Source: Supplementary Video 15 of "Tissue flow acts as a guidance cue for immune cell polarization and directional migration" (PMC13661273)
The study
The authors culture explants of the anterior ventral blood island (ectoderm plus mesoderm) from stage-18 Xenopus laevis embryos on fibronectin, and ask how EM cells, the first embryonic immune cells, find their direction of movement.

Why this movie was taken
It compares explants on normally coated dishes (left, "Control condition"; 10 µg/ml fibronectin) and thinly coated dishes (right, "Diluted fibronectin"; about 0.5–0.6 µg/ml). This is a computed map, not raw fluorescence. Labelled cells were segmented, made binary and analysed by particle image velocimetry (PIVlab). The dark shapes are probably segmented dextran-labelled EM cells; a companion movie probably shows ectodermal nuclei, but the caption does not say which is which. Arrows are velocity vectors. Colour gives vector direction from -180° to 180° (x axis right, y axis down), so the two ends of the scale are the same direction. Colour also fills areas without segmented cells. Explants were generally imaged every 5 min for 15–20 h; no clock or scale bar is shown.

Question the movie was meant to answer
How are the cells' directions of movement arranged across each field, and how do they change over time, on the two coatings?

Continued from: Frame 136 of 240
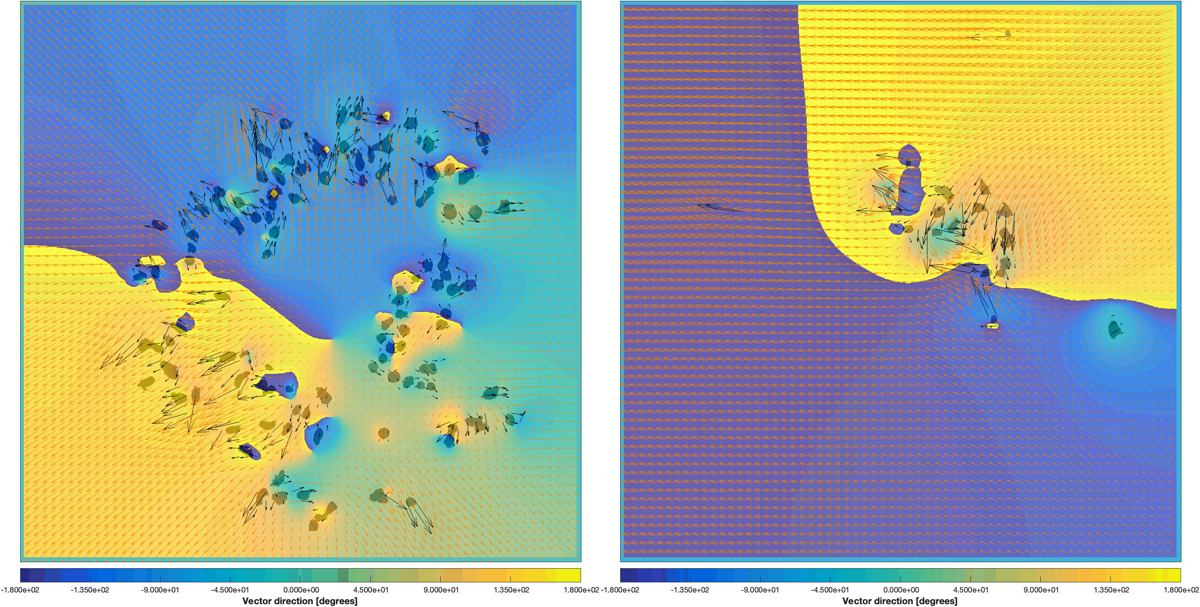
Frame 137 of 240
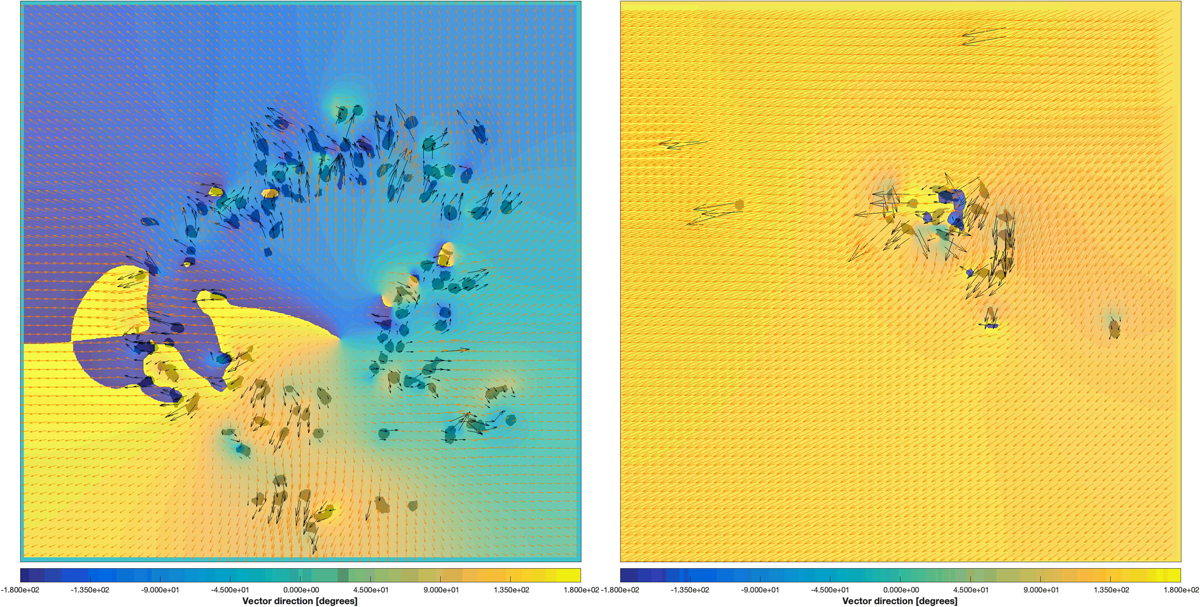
The control cells, probably EM cells, now show their clearest radial order so far, because the sectors that lagged have joined it. Headings grade around the ring: the upper rim points up, the left side left, the bottom mostly down and the right side rightward. Many inner right cells, mixed until now, also turn outward, although a few there and at the lower left still point inward. The left cells only rotate from down-left to left; the abrupt islands there are the ±180° wrap. Such matching of heading to position fits a shared cue, such as contact repulsion or spreading ectoderm, but one frame step cannot show that it lasts.

On diluted fibronectin, the cluster's right arm keeps pointing down, as it did a frame earlier, while its left part points left or down-left and a few neighbours diverge. The distant cell turns downward in place. I need to qualify my last note: a small object now appears at the base of that isolated leftward vector, not farther along it, so intermittent detection remains likelier than migration.

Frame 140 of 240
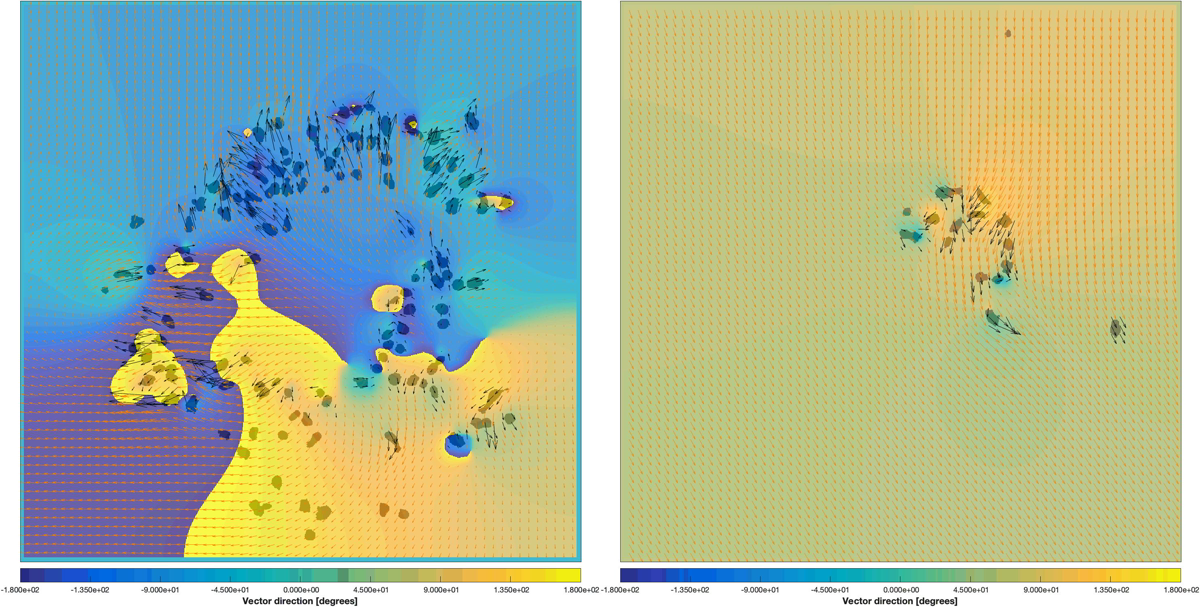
The control cells, probably EM cells, now show that the near-complete radial pattern lasts beyond a single step. The upper rim stays upward and outward and surges again by the end, and the left side keeps heading mostly left or down-left. The bottom cells point down and outward for two frames, then lose their vectors, so their last heading is unknown. On the right, the lower cells turn downward while many inner ones head upward, splitting toward neighbouring sectors. A few outermost left cells briefly point inward, so the positional cue, perhaps contact repulsion or spreading ectoderm, still only biases individuals.

On diluted fibronectin, the cluster mostly points downward, with opposed cells at its edges and no net spread; the distant cell reorients in place. I should revise my last note: the small isolated object appears farther up and left over two steps, then vanishes. If it is one object, it moves much too fast for crawling and is probably a detached cell or debris.

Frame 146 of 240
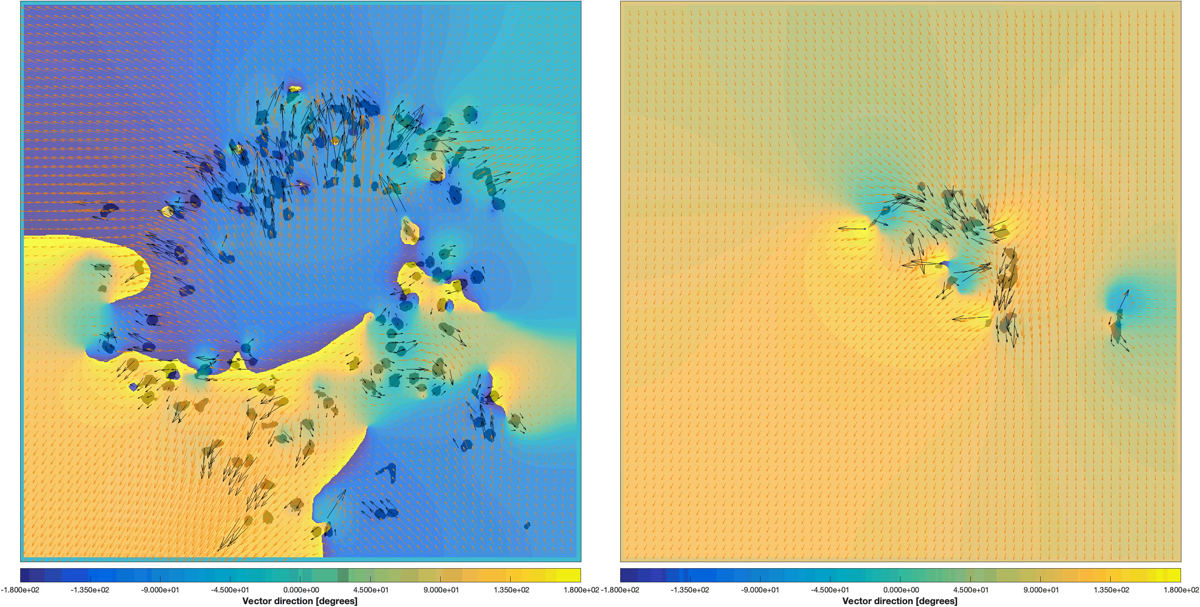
The control cells, probably EM cells, keep dispersing outward by sector, with the upper rim and the lower-left side holding their bias best. The lower left turns from mostly leftward to down and left and largely stays there, with a surge near the end, although a few cells briefly point up or inward. The upper rim keeps pointing upward and ends with long vectors fanning up-left to up-right. Bottom cells regain a strong down-left heading by the end. The lower right is the exception. Its outer cells turn upward or inward mid-interval and several still do at the end, while inner neighbours point rightward. A positional cue such as contact repulsion or spreading ectoderm may therefore act unevenly round the ring, or contacts may override it locally.

On diluted fibronectin, the cluster's shared headings break within a frame or two. It ends fanned, its flank cells pointing left and its lower arm down, a possible outward split that one frame cannot establish. The distant cell ends with opposed vectors at its two ends, fitting elongation rather than travel.

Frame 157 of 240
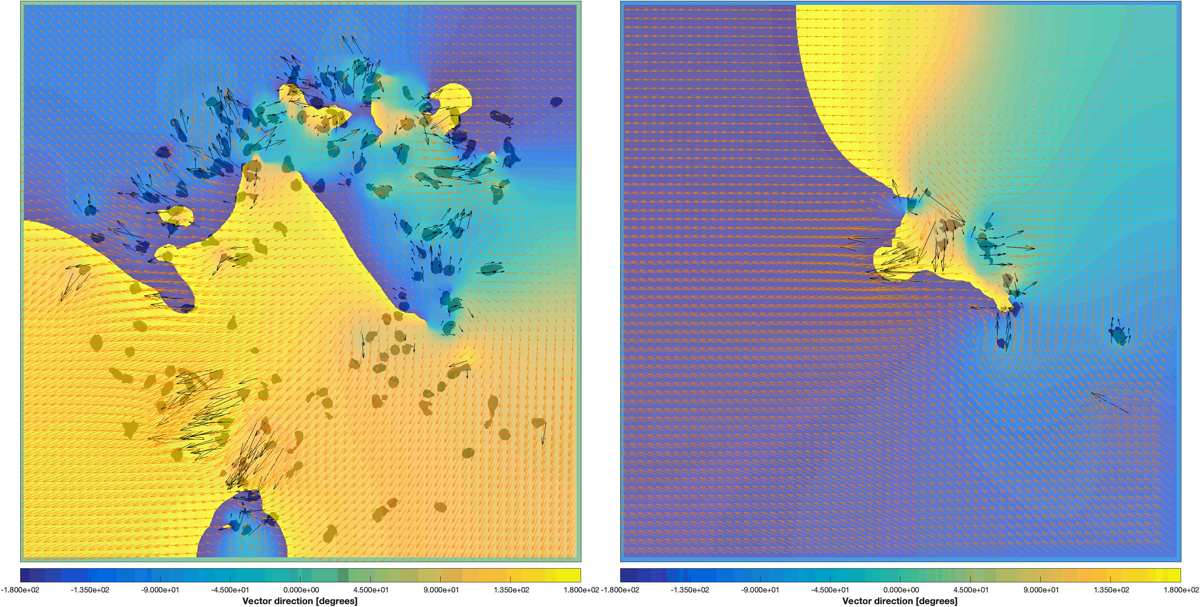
The control cells, probably EM cells, keep dispersing outward by sector, and the lower-right lapse in my last note proves temporary: those cells turn down and rightward within a few frames and mostly stay outward until many lose their vectors at the end. The lower-left side repeatedly surges down and to the left and is now the steadiest sector, while the upper left mostly keeps heading up and outward. The upper-right rim now extends farther out, with scattered cells beyond its old edge, although a few cells at the top finish pointing inward or sideways. Local recovery again favours a sustained positional cue, such as spreading ectoderm or contact repulsion, over drift.

On diluted fibronectin, the possible outward split collapses into a shared downward heading, passes through frames with few vectors, then reappears, with left cells pointing left and right cells mostly rightward. The cluster has not widened, but every cell that can be followed for most of the interval ends lower, typically by more than one cell width. That is as fast as the control cells move outward. These cells are therefore moving, but together and along the shifting ectoderm of the companion map, so what they lack is radial order rather than displacement. The distant cell rounds up almost in place, probably retracting.

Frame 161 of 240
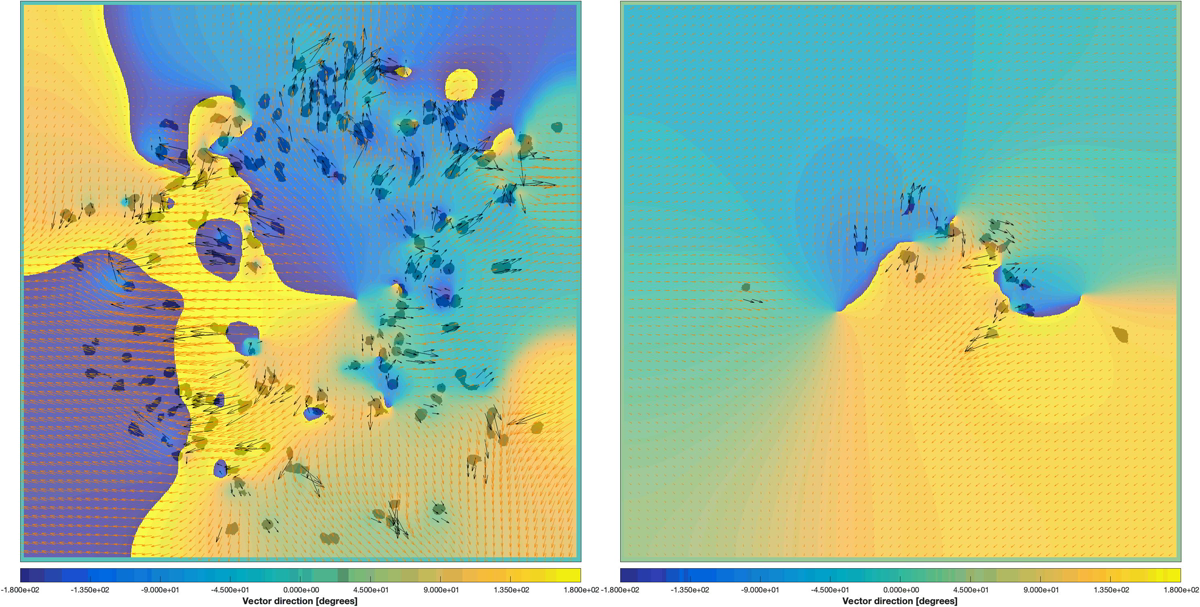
The control cells, probably EM cells, keep dispersing by sector and end with another broadly radial pattern. The upper rim heads mostly upward throughout, with its longest vectors late in the interval. The lower-left side again surges down and to the left, loses some order partway, surges once more, then turns mostly leftward. By the end, many right-hand cells point right and several bottom cells point downward. The left arm now reaches farther out. A few lower-right and upper-right cells still point inward or across, and parts of the left arm swing off the radial line. The cue, perhaps spreading ectoderm or contact repulsion, therefore reasserts itself after lapses without locking every cell, and most tracked cells still gain distance from the centre.

On diluted fibronectin, the outward split is lost within a frame, briefly returns, then breaks up, with top cells pointing up and others downward or sideways. The cluster hardly widens and its downward shift pauses, while the distant cell elongates nearly in place.

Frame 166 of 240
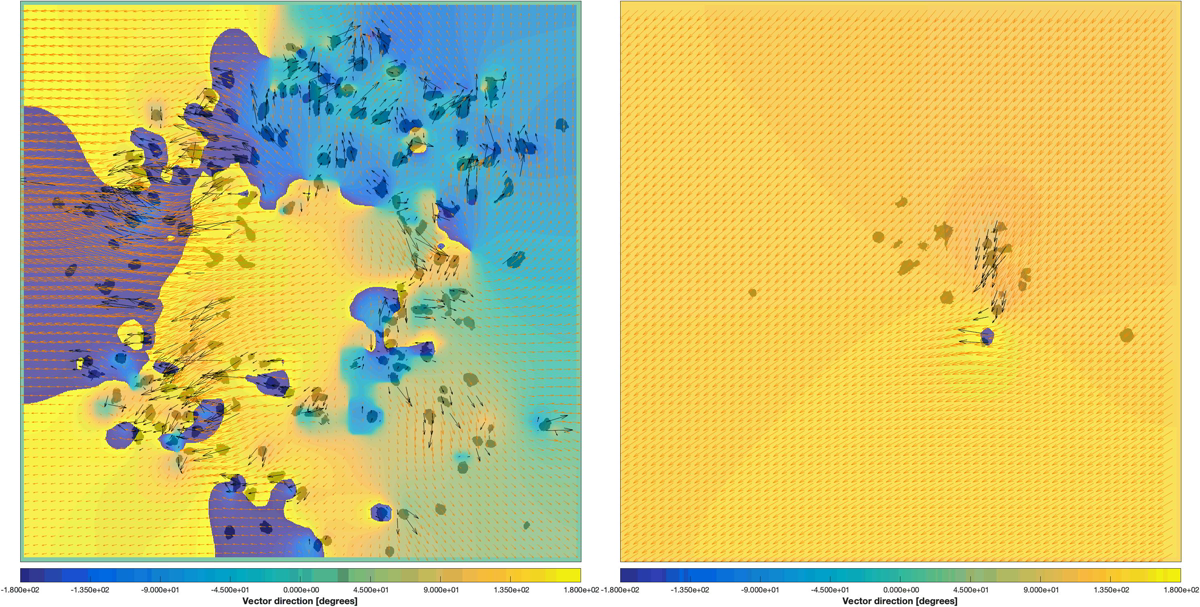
The control cells, probably EM cells, keep dispersing outward, and the left side now carries the strongest push. Its upper part, partly down-left at first, swings up and to the left within a frame, mostly holds that bias, and ends with long, nearly leftward vectors. The lower-left group stays mainly down-left and surges again at the end, despite a few outermost cells pointing inward or across. The upper rim remains upward. The right side is less steady: several cells turn inward midway, recover by the next frame, and a small inner group ends heading down and inward. The left flank's sustained outward bias fits a cue such as free space, spreading ectoderm or contact repulsion, whose effect varies around the ring.

On diluted fibronectin, headings stay mixed and the cluster does not clearly widen. Only its right arm carries vectors at the end, mostly down and slightly left, so the uniform fill is extrapolation, not newly shared direction. The distant cell becomes compact almost in place, probably retracting again.

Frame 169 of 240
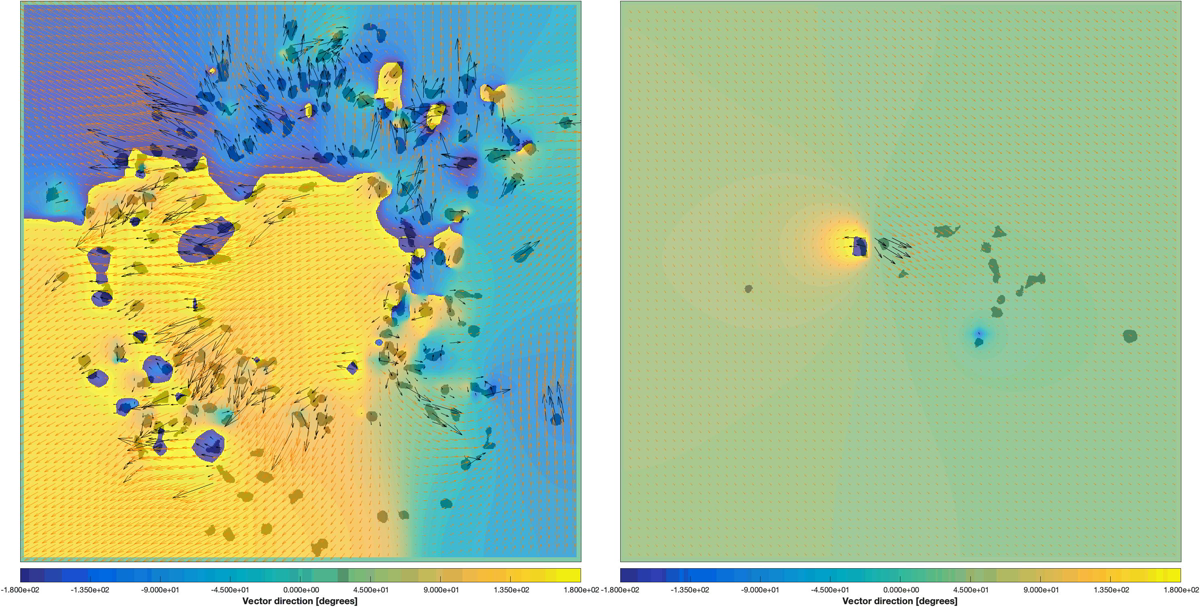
The control cells, probably EM cells, keep their sector-by-sector outward bias, and the bottom lapses and recovers within this interval. The upper rim stays upward and outward throughout, ending with long up-left vectors on its left shoulder, while the upper-right edge briefly turns downward and then mostly recovers. On the left, the strongest push passes from the upper part to the lower: headings swing from leftward to down-left, and the inner lower-left group finishes with a pronounced surge. Several bottom cells turn up or inward for one frame, then their neighbours point down-left again, although the lowest cells lack vectors at the end. A far-right cell also finishes pointing upward. Such rapid return fits a persisting positional cue, such as spreading ectoderm or contact repulsion, that tolerates individual turns.

On diluted fibronectin, most cells briefly carry mixed, opposing vectors, then few do. The leftmost cell ends pointing left while objects beside it point right and downward, perhaps parting after contact. The cluster hardly widens, but its downward shift resumes, so its cells again travel as a group without a radial pattern.

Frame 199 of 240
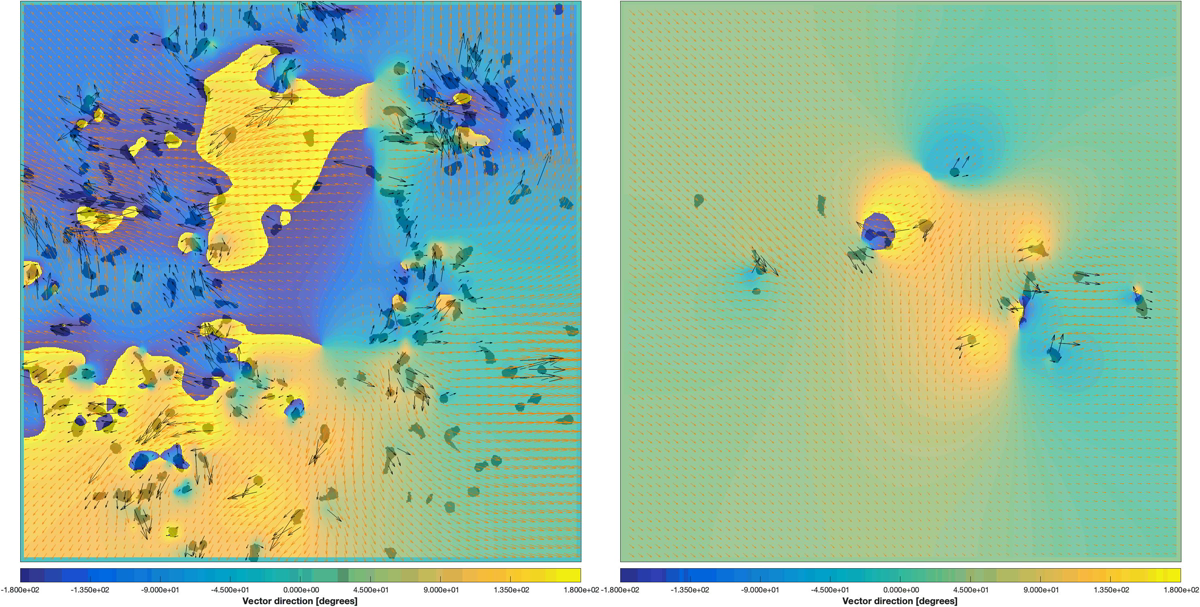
The control cells, probably EM cells, have spread far enough that their ring reaches the field's edges, so the outward bias has become net dispersal. Their pace is steady, about one cell width every eight frames, the same as before. The left side now extends to the edge, while the upper rim thins, perhaps because cells leave the field. Direction remains biased by sector: the upper left becomes mixed midway, then regains mostly left and up-left headings, and the lower left stays largely down-left. The right side, the most disordered part of the ring until now, points outward more often, with several far-right cells heading right. Some trailing upper cells head down-left, and the upper right ends mixed. Overall order is only slightly weaker although cells have separated, so close crowding does not seem to be needed to maintain it. Spreading ectoderm could supply the bias.

On diluted fibronectin, the cluster now loosens clearly: the typical distance from its middle rises by more than half, with more separated cells, but its headings change repeatedly. The distant cell travels about three cell widths, stretching and then turning back upward. In the companion map, the ectoderm has torn away from much of this area and thinned, so some of these cells now lie off the sheet. Weak adhesion therefore does not abolish travel. The isolated speck I called probable debris enlarges and gains vectors, so it is more likely a cell.

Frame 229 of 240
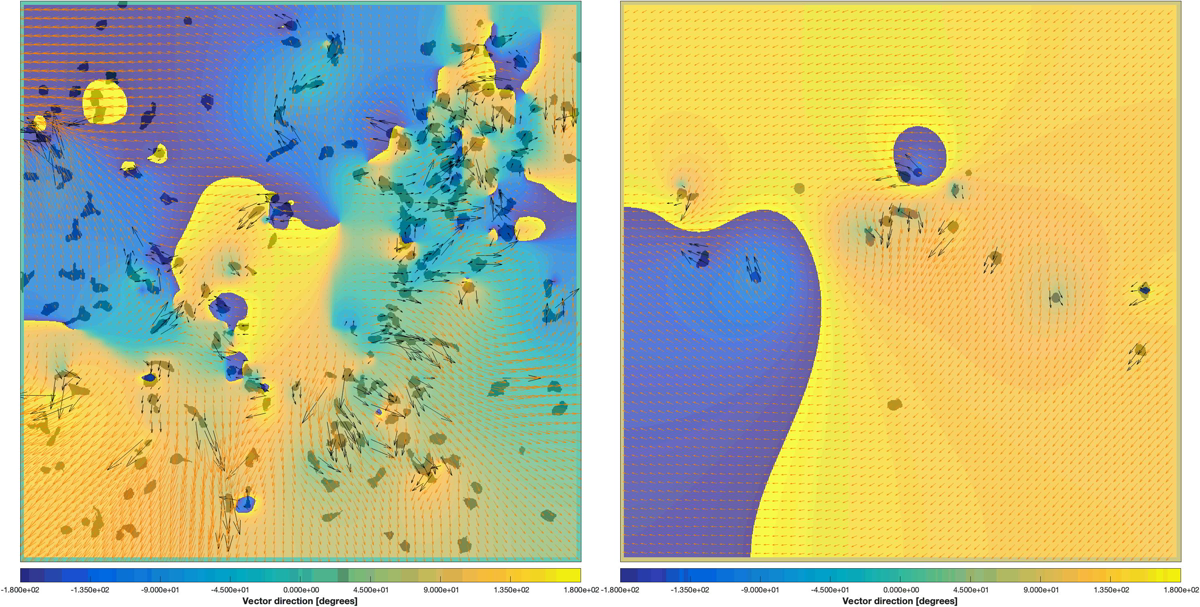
The control cells, probably EM cells, keep a sector-based outward bias and a steady outward pace, though their order is somewhat looser than at its clearest. The weakening is mainly along the upper rim; the bottom and right now hold as well as or better than before. Left-hand cells mostly point left, alternating between up-left and down-left, and the lower right shows a strong downward burst midway. The bottom briefly turns upward in places, then points down again by the next sampled moment. The left side thins, probably as cells leave the field, while the upper right stays crowded and ends mixed around a mainly upward and rightward heading. Crowding therefore neither ensures order there nor seems necessary for it elsewhere. Local contacts and a broader cue, such as spreading ectoderm, may compete there.

On diluted fibronectin, somewhat more than a dozen cells are scattered singly or in small groups, and they now reach clearly farther out on both sides than at the start of the interval. Most headings do not last, and the whole-field direction flips are extrapolated from these few cells. Cells thus disperse without sustained radial order, consistent with weak adhesion or a missing tissue cue; in the companion map, little continuous ectoderm remains around many of them.

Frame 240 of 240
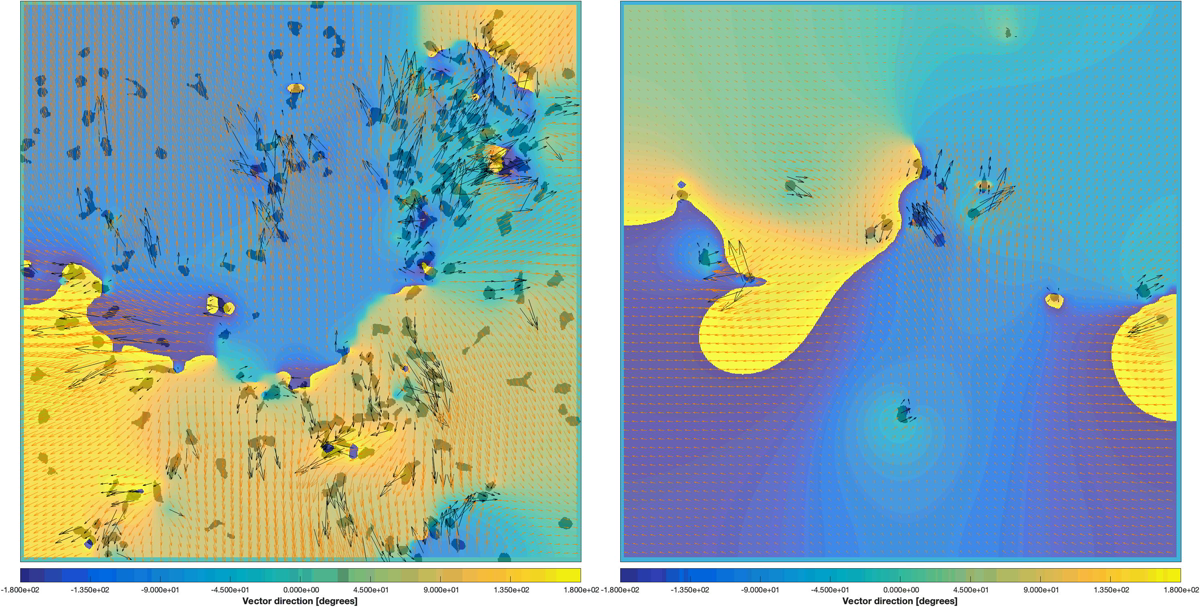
The control cells, probably EM cells, lapse once more and then regain a broad outward pattern, so the looser order in my last note was not a final loss of direction. Early on, many upper-left cells turn inward, right and downward. Within a few frames the upper cells point up again and the lower ones mostly down. By the end the left side points left and several right-hand cells point right, although the upper-right corner and bottom-right edge remain exceptions. Sparse cells recover as well as crowded ones, which favours a broad cue, such as spreading ectoderm, over contact repulsion alone, but this map cannot show the cue.

On diluted fibronectin, headings keep changing and the cells' span hardly grows. One lower cell appears as two objects, then one again, with opposed vectors, so stretching, imperfect segmentation or brief contact explains it better than division. Thin coating permits motility, but lasting radial order appears only on the control, in this single pair of explants.

